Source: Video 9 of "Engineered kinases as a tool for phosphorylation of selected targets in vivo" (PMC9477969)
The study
The authors fuse kinase domains to small binders of fluorescent proteins, to direct phosphorylation to a chosen tagged protein in living Drosophila embryos. One such kinase, based on Rok, is aimed at Sqh::GFP, the tagged myosin II regulatory light chain, and tested in tissues including the tracheal (respiratory) system.

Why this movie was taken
It is the control, without engineered kinase, for live imaging of tracheal dorsal branches. The embryo carries sqh_Sqh::GFP and the kniGal4 driver (active in dorsal and ventral tracheal branches, not the dorsal trunk). Sqh::GFP is green; alpha-cat::mCherry (α-Catenin, marking cell junctions) is red. The authors note that this α-Catenin line also shows background expression in the epidermis, whatever the driver. Dorsolateral view, confocal projections. Top panel: merge; bottom panel: alpha-cat::mCherry alone, in grey. One image every 5 min, printed clock 0 to 80 min; 40× objective; scale bar 10 µm. The embryo's orientation in the frame is not stated.

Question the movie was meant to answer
Without the engineered kinase, what do the cell junctions of the dorsal branches do over time, and how is Sqh::GFP distributed?

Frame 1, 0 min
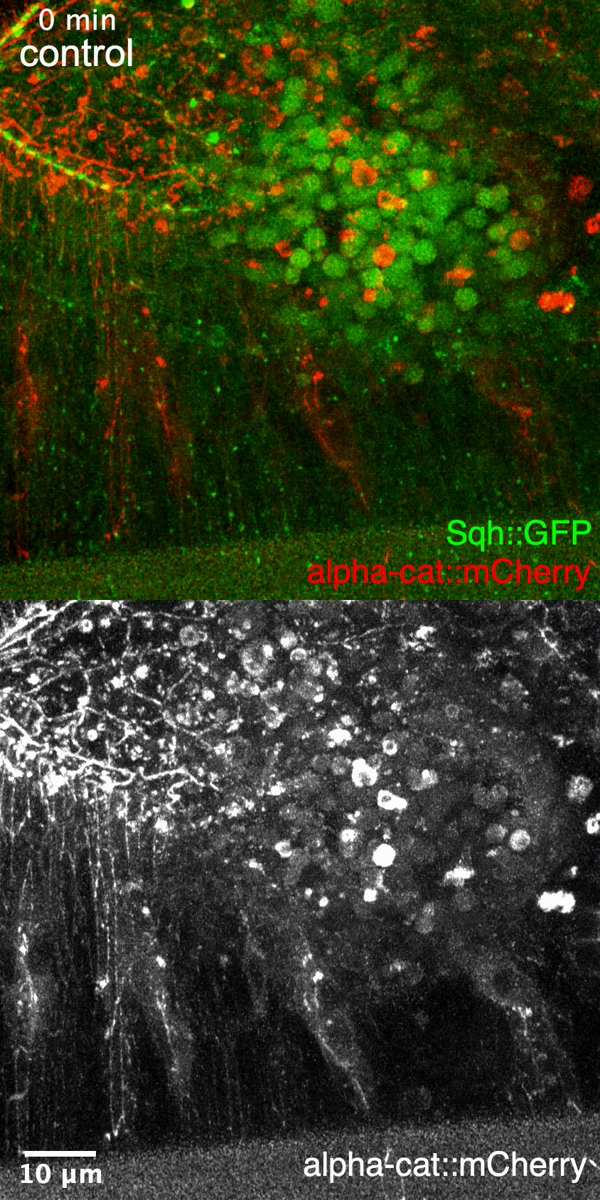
This embryo is building its tracheal dorsal branches, thin epithelial tubes that grow out of each segment's trunk toward the dorsal midline. In other work, FGF-guided tip cells migrate and pull the branch, while the stalk cells behind them change from a side-by-side to an end-to-end arrangement. Their junctions remodel from contacts between neighbours into seams where a cell seals onto itself. Earlier studies found that this intercalation can proceed without myosin II activity in the tracheal cells. Rok activates myosin by phosphorylating its light chain, Sqh, so the engineered kinase asks what excess activation does to the branches; this embryo supplies the baseline.

At the start, about four faint, segmentally spaced, elongated cell groups are probably the dorsal branches, with α-Catenin in bright spots and short lines along them. The fine parallel lines are probably junctions of stretched epidermal cells, from the line's background expression. Sqh::GFP shows no obvious enrichment in the branches, only scattered puncta. It instead marks a continuous line beside the α-Catenin meshwork, probably the actomyosin cable at the epidermal leading edge during dorsal closure, which would place dorsal on that side. The cluster of round bodies bright in the GFP channel may be autofluorescent yolk, so I would not read it as myosin.

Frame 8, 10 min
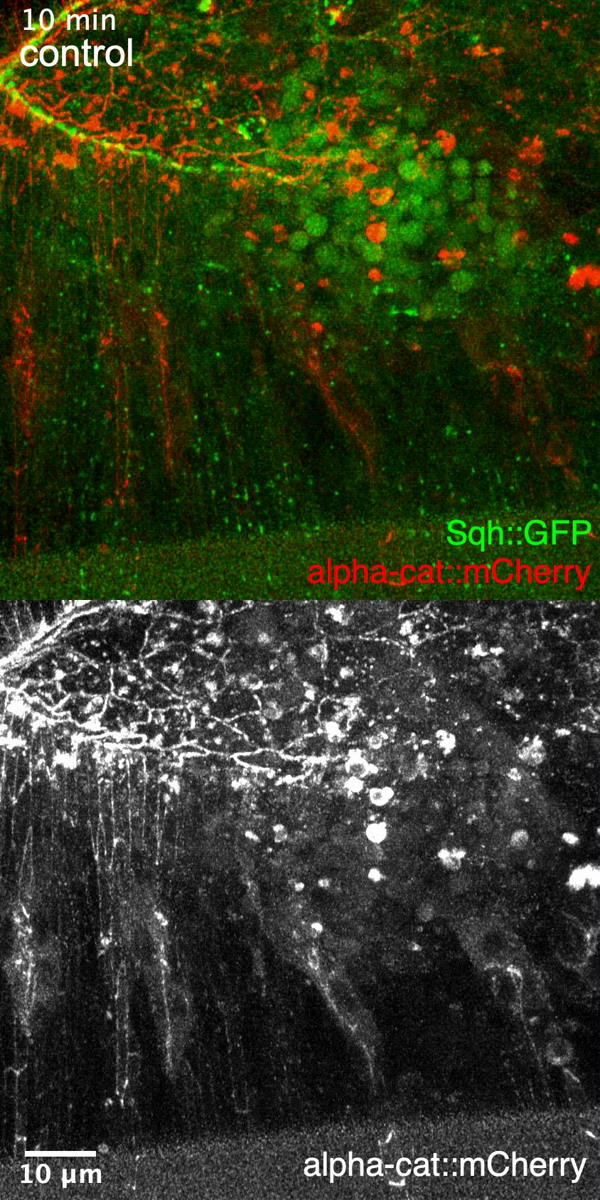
The dorsal opening is closing. At one end, the two Sqh::GFP-lined epidermal edges, separate at 0 min, have nearly met in a V by 10 min. This supports reading the line as the leading-edge cable, and the α-Catenin meshwork between the edges is probably amnioserosa. In other work, cable tension, amnioserosa contraction and zippering at the corners drive closure; this movie cannot separate them. The cable can now also be followed farther over the yolk, where fewer globules are visible, probably because tissue is covering them or the imaged depth has shifted.

The branches keep their elongated shape, with α-Catenin still in spots and short lines, so no junction conversion can be resolved yet. Their spots shift about 5 µm dorsally, but nearby epidermal marks shift similarly, so tissue movement or embryo rolling explains this as well as branch migration. Sqh::GFP remains punctate around the branches, without clear enrichment there. Some puncta now form rows along the flank, probably in the epidermis.

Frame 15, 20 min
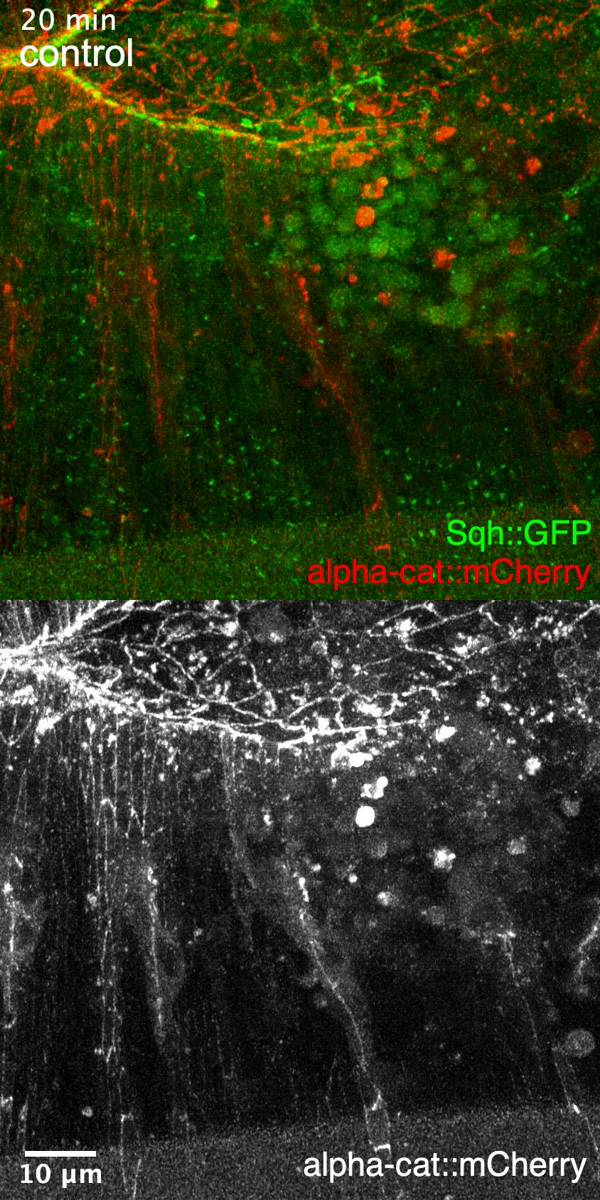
The epidermis is zippering shut from the corner. The Sqh::GFP-lined edges, which met at the margin of view at 10 min, have now joined into a short seam, and the fork has moved roughly 8 µm along it. Beyond the fork, the cable can be followed farther over the yolk, and the α-Catenin-marked amnioserosa still separates the two edges. In other work, opposing cells grip each other with protrusions, which are not resolved here.

Most branch spots move about 5 µm dorsally, much as nearby epidermal junctions do. The long middle branch moves farther at its dorsal end than near its base: the stretch from its leading spot to a transverse α-Catenin contact lower down lengthens from about 32 to 35 µm, so this branch is probably extending. Its distal stalk now carries one long, thin α-Catenin line, as intercalation would produce, though a change in focus is possible. Nearer the base, two transverse contacts about 6.5 µm apart are joined by a pair of parallel lines. This box probably outlines neighbouring cells that still meet side by side, so intercalation may be further along distally than proximally. Sqh::GFP still shows no line matching these junctions, only scattered puncta.

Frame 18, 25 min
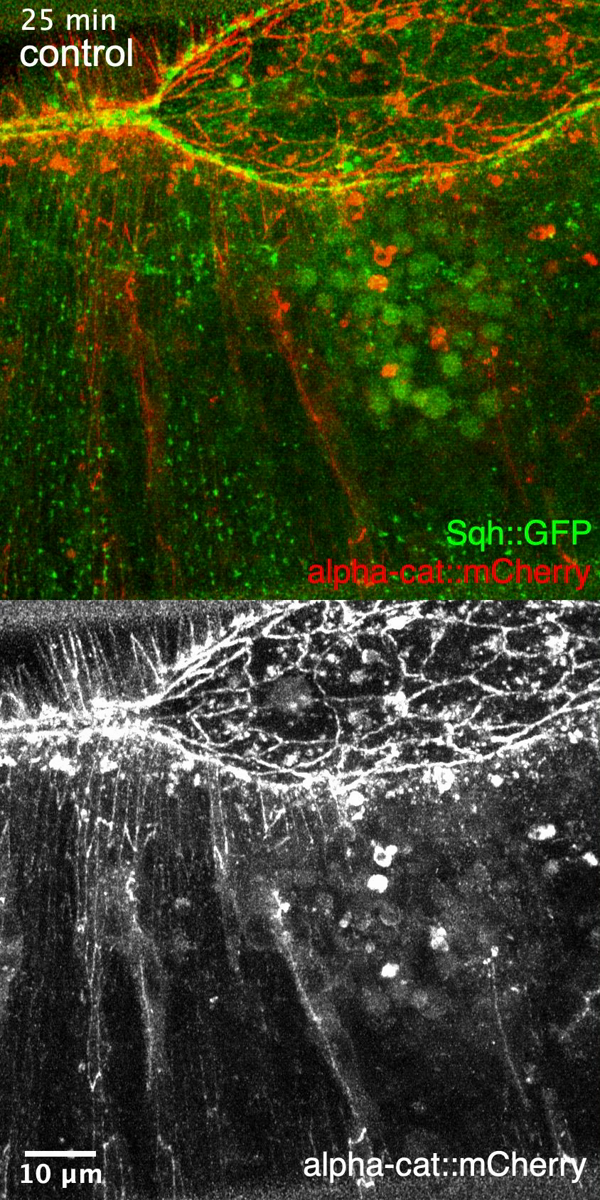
The two epidermal flanks keep zippering together: the fork has advanced about 10 µm or more along the closing midline, with a longer Sqh::GFP-rich seam behind it. Rolling or re-centring has also brought the opposite flank into view, so the exact speed is unreliable. That flank mirrors this one, with fine α-Catenin lines meeting its own Sqh::GFP-lined edge. Between them lies a wedge of polygonal amnioserosa cells, narrowing into the fork, so the earlier cable and dorsal-side readings are now well supported. Near the edge, short oblique α-Catenin segments join some parallel lines, as expected for the ends of elongated dorsal epidermal cells.

The dorsal branches gain little. Their leading spots move only 1–2 µm dorsally relative to these epidermal junctions, and the middle stalk adds a similar amount, to about 37 µm between its leading spot and the transverse contact near its base; parallax between depths could produce either. Above that contact the middle branch keeps one long, thin α-Catenin line, making a purely momentary focus effect less likely. Below it the paired lines remain, so the proximal cells have not visibly rearranged. Sqh::GFP puncta stand out more across the flank, without enrichment along the branches.

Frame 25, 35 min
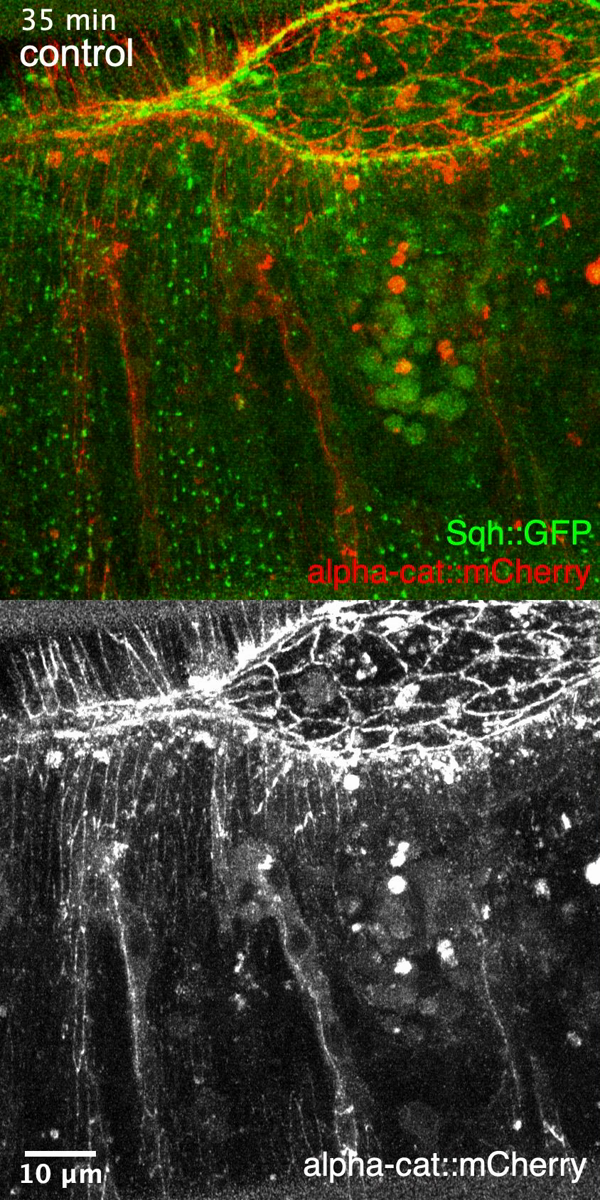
The flanks keep zippering steadily: the fork advances about 4 µm by 30 min and 5 µm more by now, and lies level with a bright band of epidermal junctions that had been ahead of it. Amnioserosa cells are probably contracting too, since one large cell near the fork narrows from about 12 to 9 µm; compression by the converging edges could also do this. Sqh::GFP stays strong at the fork and open edge but fades along the oldest seam, perhaps because the cable disassembles once edges fuse, although focus may contribute.

The two clearest dorsal branches now each carry a thin, nearly continuous α-Catenin line. In the middle branch it runs beside diffuse cell bodies with dark ovals, probably nuclei. This strengthens the case for advanced intercalation in the distal stalk, but does not prove self-sealed seams. Near the base, the two transverse contacts and the paired lines between them are still there, so neighbouring cells probably still share intercellular junctions in that stretch. The tips move about 4–5 µm dorsally, as does the leading edge, and the middle stalk stays about 37 µm long above those contacts, so extension has largely paused. Sqh::GFP still does not line the branch junctions.

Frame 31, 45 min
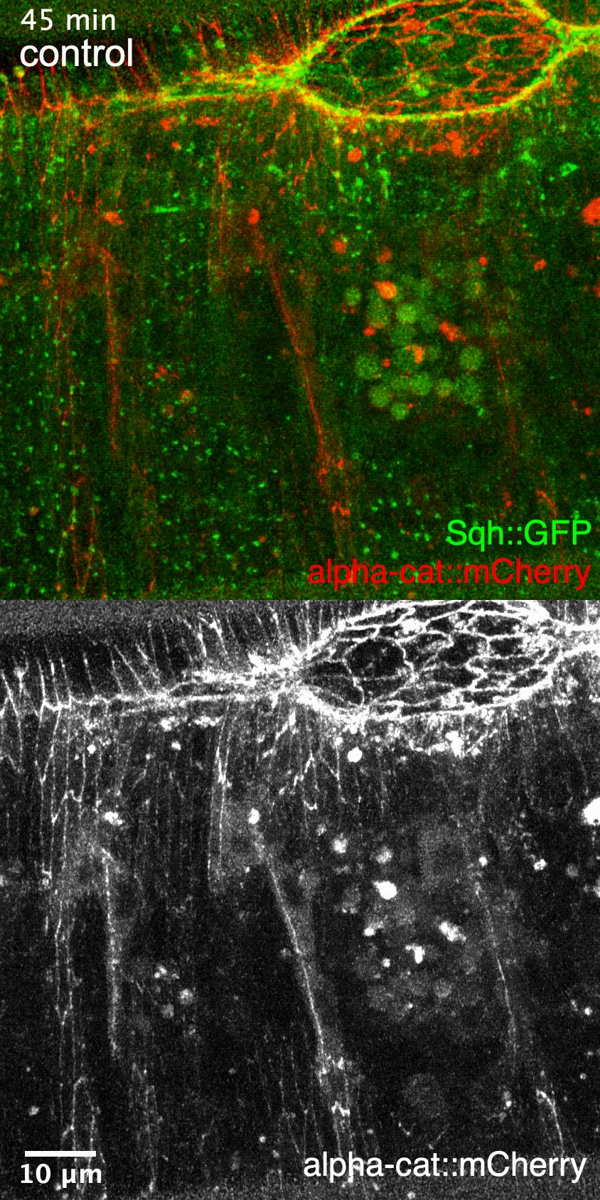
Dorsal closure is now zippering from two ends. The near fork advances another 10 µm or so along the midline, fairly steadily, and a second Sqh::GFP-rich corner has come into view opposite it, leaving a lens of amnioserosa about 38 µm long and at least 16 µm wide, its far edge reaching the limit of view. The amnioserosa cells next to the near fork are squeezed into flatter wedges, consistent with contraction, compression or both. Sqh::GFP remains strongest at the corners and open edges, and again weakens along the oldest seam.

The dorsal branches keep their arrangement. The middle tip moves about 6 µm dorsally but stays 18–19 µm from the epidermal edge, so it is probably carried with the surrounding tissue. Its distal α-Catenin line is straighter and sharper. The two transverse contacts nearer the base persist about 6.5 µm apart, with paired lines between them, so this stretch of the stalk has probably not converted to a single seam. Intercalation therefore looks advanced distally and unfinished proximally. No Sqh::GFP line accompanies these junctions, so any myosin there remains below what this projection resolves.

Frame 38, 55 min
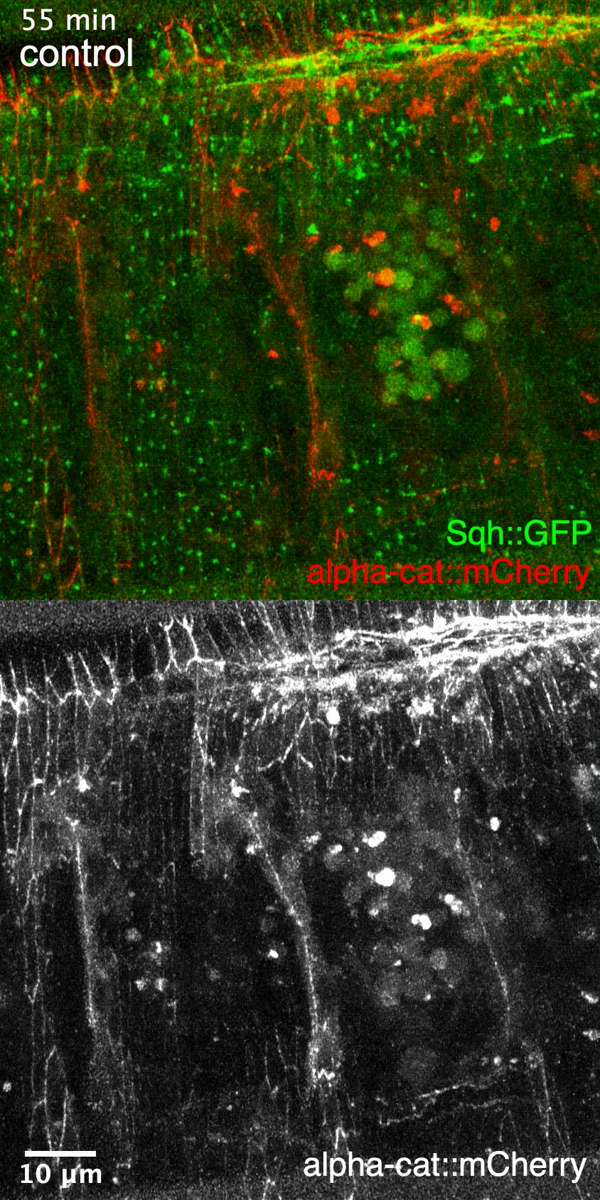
The last opening in view is collapsing into a slit. The amnioserosa lens narrows from at least 16 µm to about 11 µm by 50 min and roughly 5 µm now. Its cells flatten until their α-Catenin junctions run almost parallel, so the edges are closing mainly side to side rather than only by fork advance. Edge tension, amnioserosa contraction and cell internalisation could all contribute. Sqh::GFP stays concentrated along the slit and weakens further on the older seam, supporting cable disassembly after fusion.

The branches persist as thin α-Catenin lines. The middle stalk bends but stays continuous; its tip advances about 4 µm, mostly with the tissue. The junction box near its base is now changing: from 50 min one of its paired lines brightens, and by 55 min the upper transverse contact has broken into spots while the lower one remains. This may be proximal cells starting to exchange shared junctions for a single seam. Sqh::GFP still does not line the branches. At the foot of the third branch, two wavy α-Catenin lines form a narrow loop running across the branch axis. They probably belong to the dorsal trunk, from which these branches grow, although kniGal4 should not label it.

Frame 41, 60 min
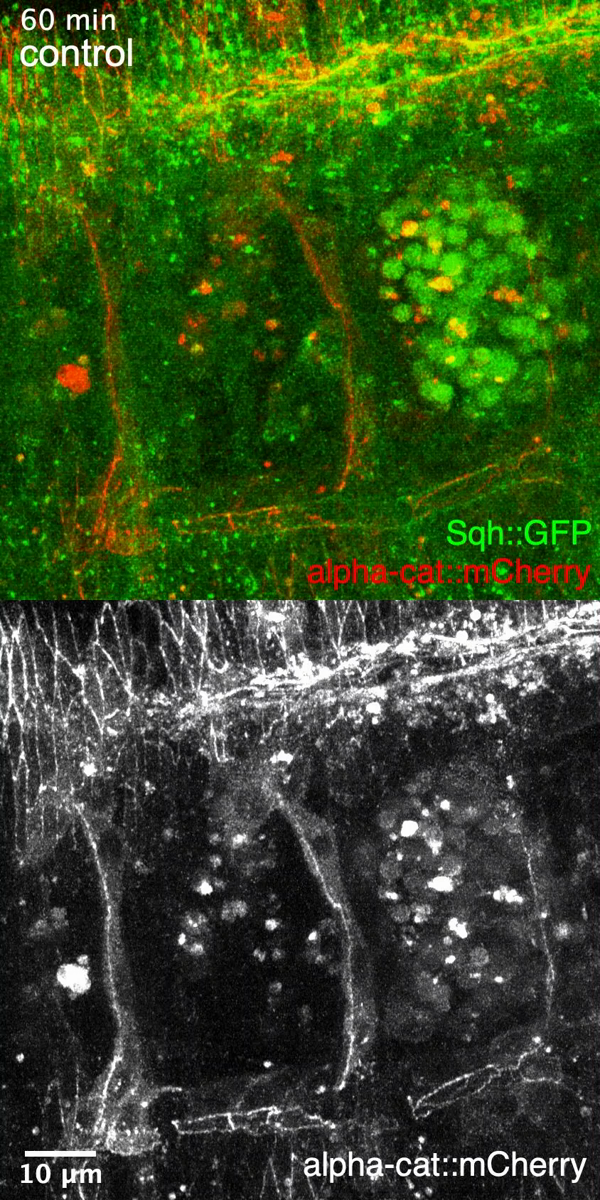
The middle dorsal branch completes the most visible junction change of the movie. The box near its base, with two transverse contacts until 50 min and one at 55 min, has given way to one bright α-Catenin line that runs on to the foot of the stalk, with only small spots beside it. The whole line is now about 48 µm long. This fits neighbouring cells replacing shared junctions with a single seam, but yolk and Sqh::GFP have brightened throughout and epidermal lines have faded, so a deeper view may hide part of the box. The first branch also carries a long line, though a small mesh of junctions remains at its foot.

The wavy junctions now form narrow loops between branch bases, and Sqh::GFP runs along them as two continuous parallel lines nearly 4 µm apart. These are the outlines expected of the wider dorsal trunk tube. In other work, trunk cells express Spalt rather than Knirps and do not intercalate (PMC4304712), so the α-Catenin there is probably independent of kniGal4.

The middle tip comes closer to the epidermal edge, to about 11 µm; rolling between depths could produce this. The slit stays a few micrometres wide, lined by Sqh::GFP, while no Sqh::GFP line follows the branch junctions.

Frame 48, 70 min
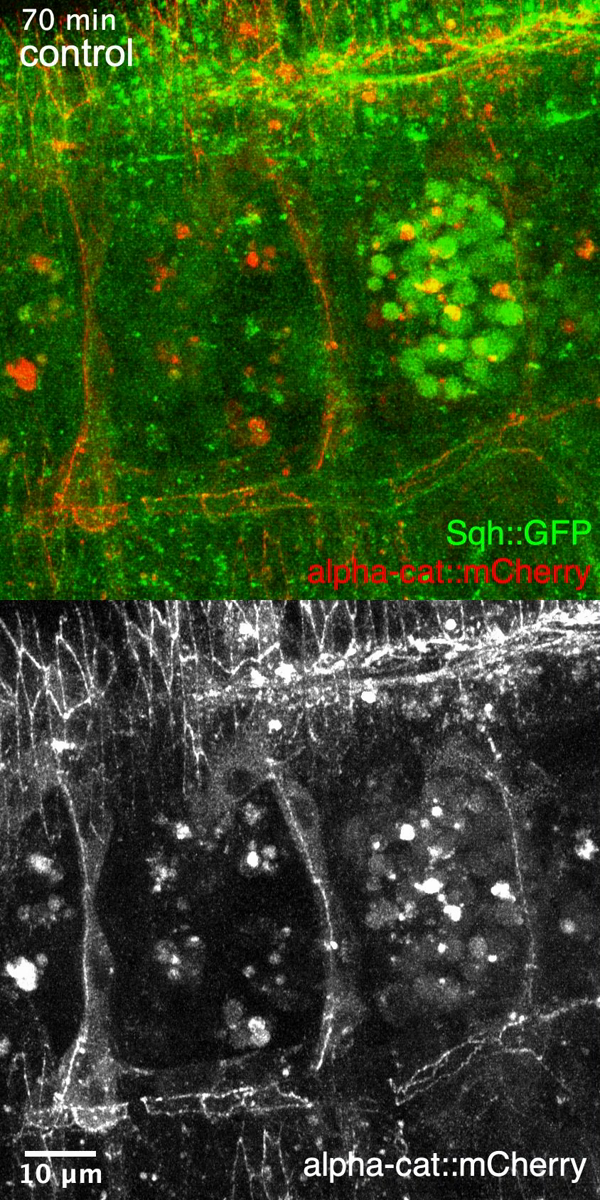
The middle stalk now looks like a chain of elongated cells, and the first branch shows it best: one cell body swells above and another below a pinched waist, around one continuous thin α-Catenin line. This end-to-end shape supports late intercalation more strongly than line continuity alone, although a projection cannot prove that each cell has sealed onto itself. On the middle line, a bright spot lies about 6 µm farther from the tip, relative to the line's bend, than the one seen at 65 min, so it is probably a passing particle. A smaller spot stays at the bend, where the distal cell body ends, and short transverse marks stay near the base. These are better candidates for contacts between successive seams.

At the middle branch's dorsal end, diffuse signal surrounds a dark, probably nuclear, oval beyond the line, likely a tip cell. The tip stays about 10 µm from the closing edge, so it shows little further extension. The third line can be followed farther dorsally, through growth or clearer focus.

The epidermal slit has largely collapsed into one Sqh::GFP-rich seam; α-Catenin particles beneath it may be amnioserosa remnants. Sqh::GFP keeps outlining the dorsal trunk as two lines and gives the branch stalks a faint diffuse haze, but still does not line their junctions.

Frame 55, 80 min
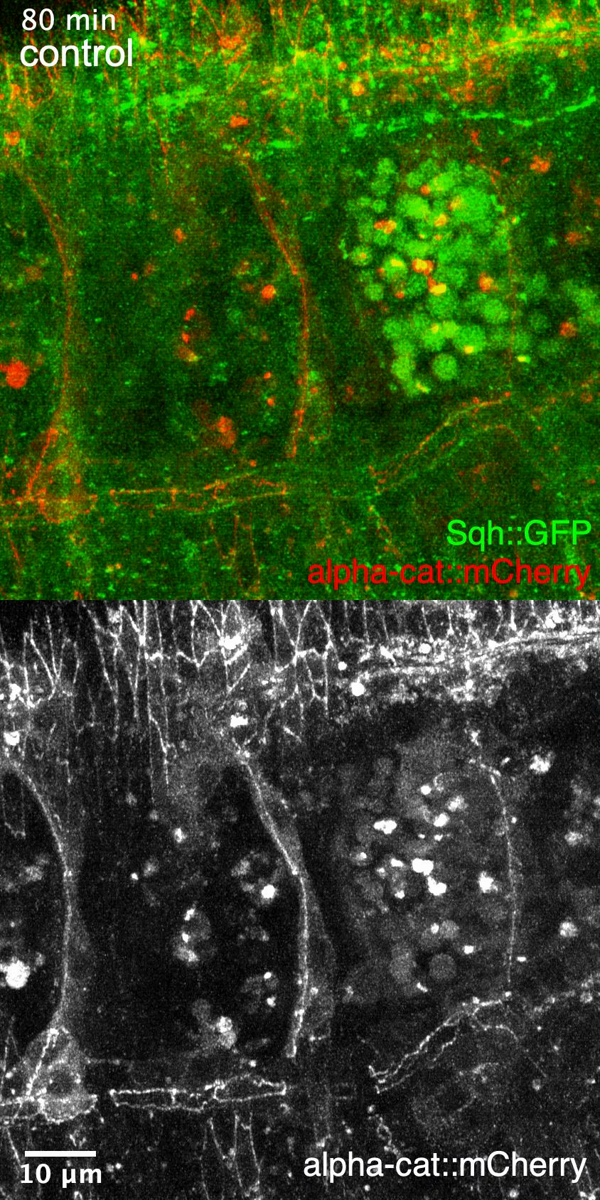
The dorsal branches hold their form as intact, slender tubes. Stalk cell bodies still flank unbroken α-Catenin lines, and the third line is now easier to trace along most of its length. Small α-Catenin puncta remain at the middle stalk's bend and base, where short intercellular contacts could separate self-sealed seams, though neither is resolved. The bright particle seen farther along the line at 70 min is gone.

Since 60 min the dorsal trunk has moved about 4 µm toward the nearly stationary seam. The middle tip holds its place, so the stalk between them has shortened from about 48 to 44 µm; tilt of the stalk in depth could contribute. In other work the trunks shift dorsally during closure, coupled to the epidermis through a shared matrix (PMC13260368). The closed seam loses a little more Sqh::GFP, again fitting cable disassembly. About 10 µm beneath it, Sqh::GFP forms a longer, nearly continuous parallel line, where only short stretches were visible from 55 to 75 min; it may be the cardioblast row.

Without the engineered kinase, then, junctions progress from spots, short segments and a paired box to long single lines, consistent with intercalation, while Sqh::GFP shows no detectable enrichment along them. That does not exclude low myosin levels.

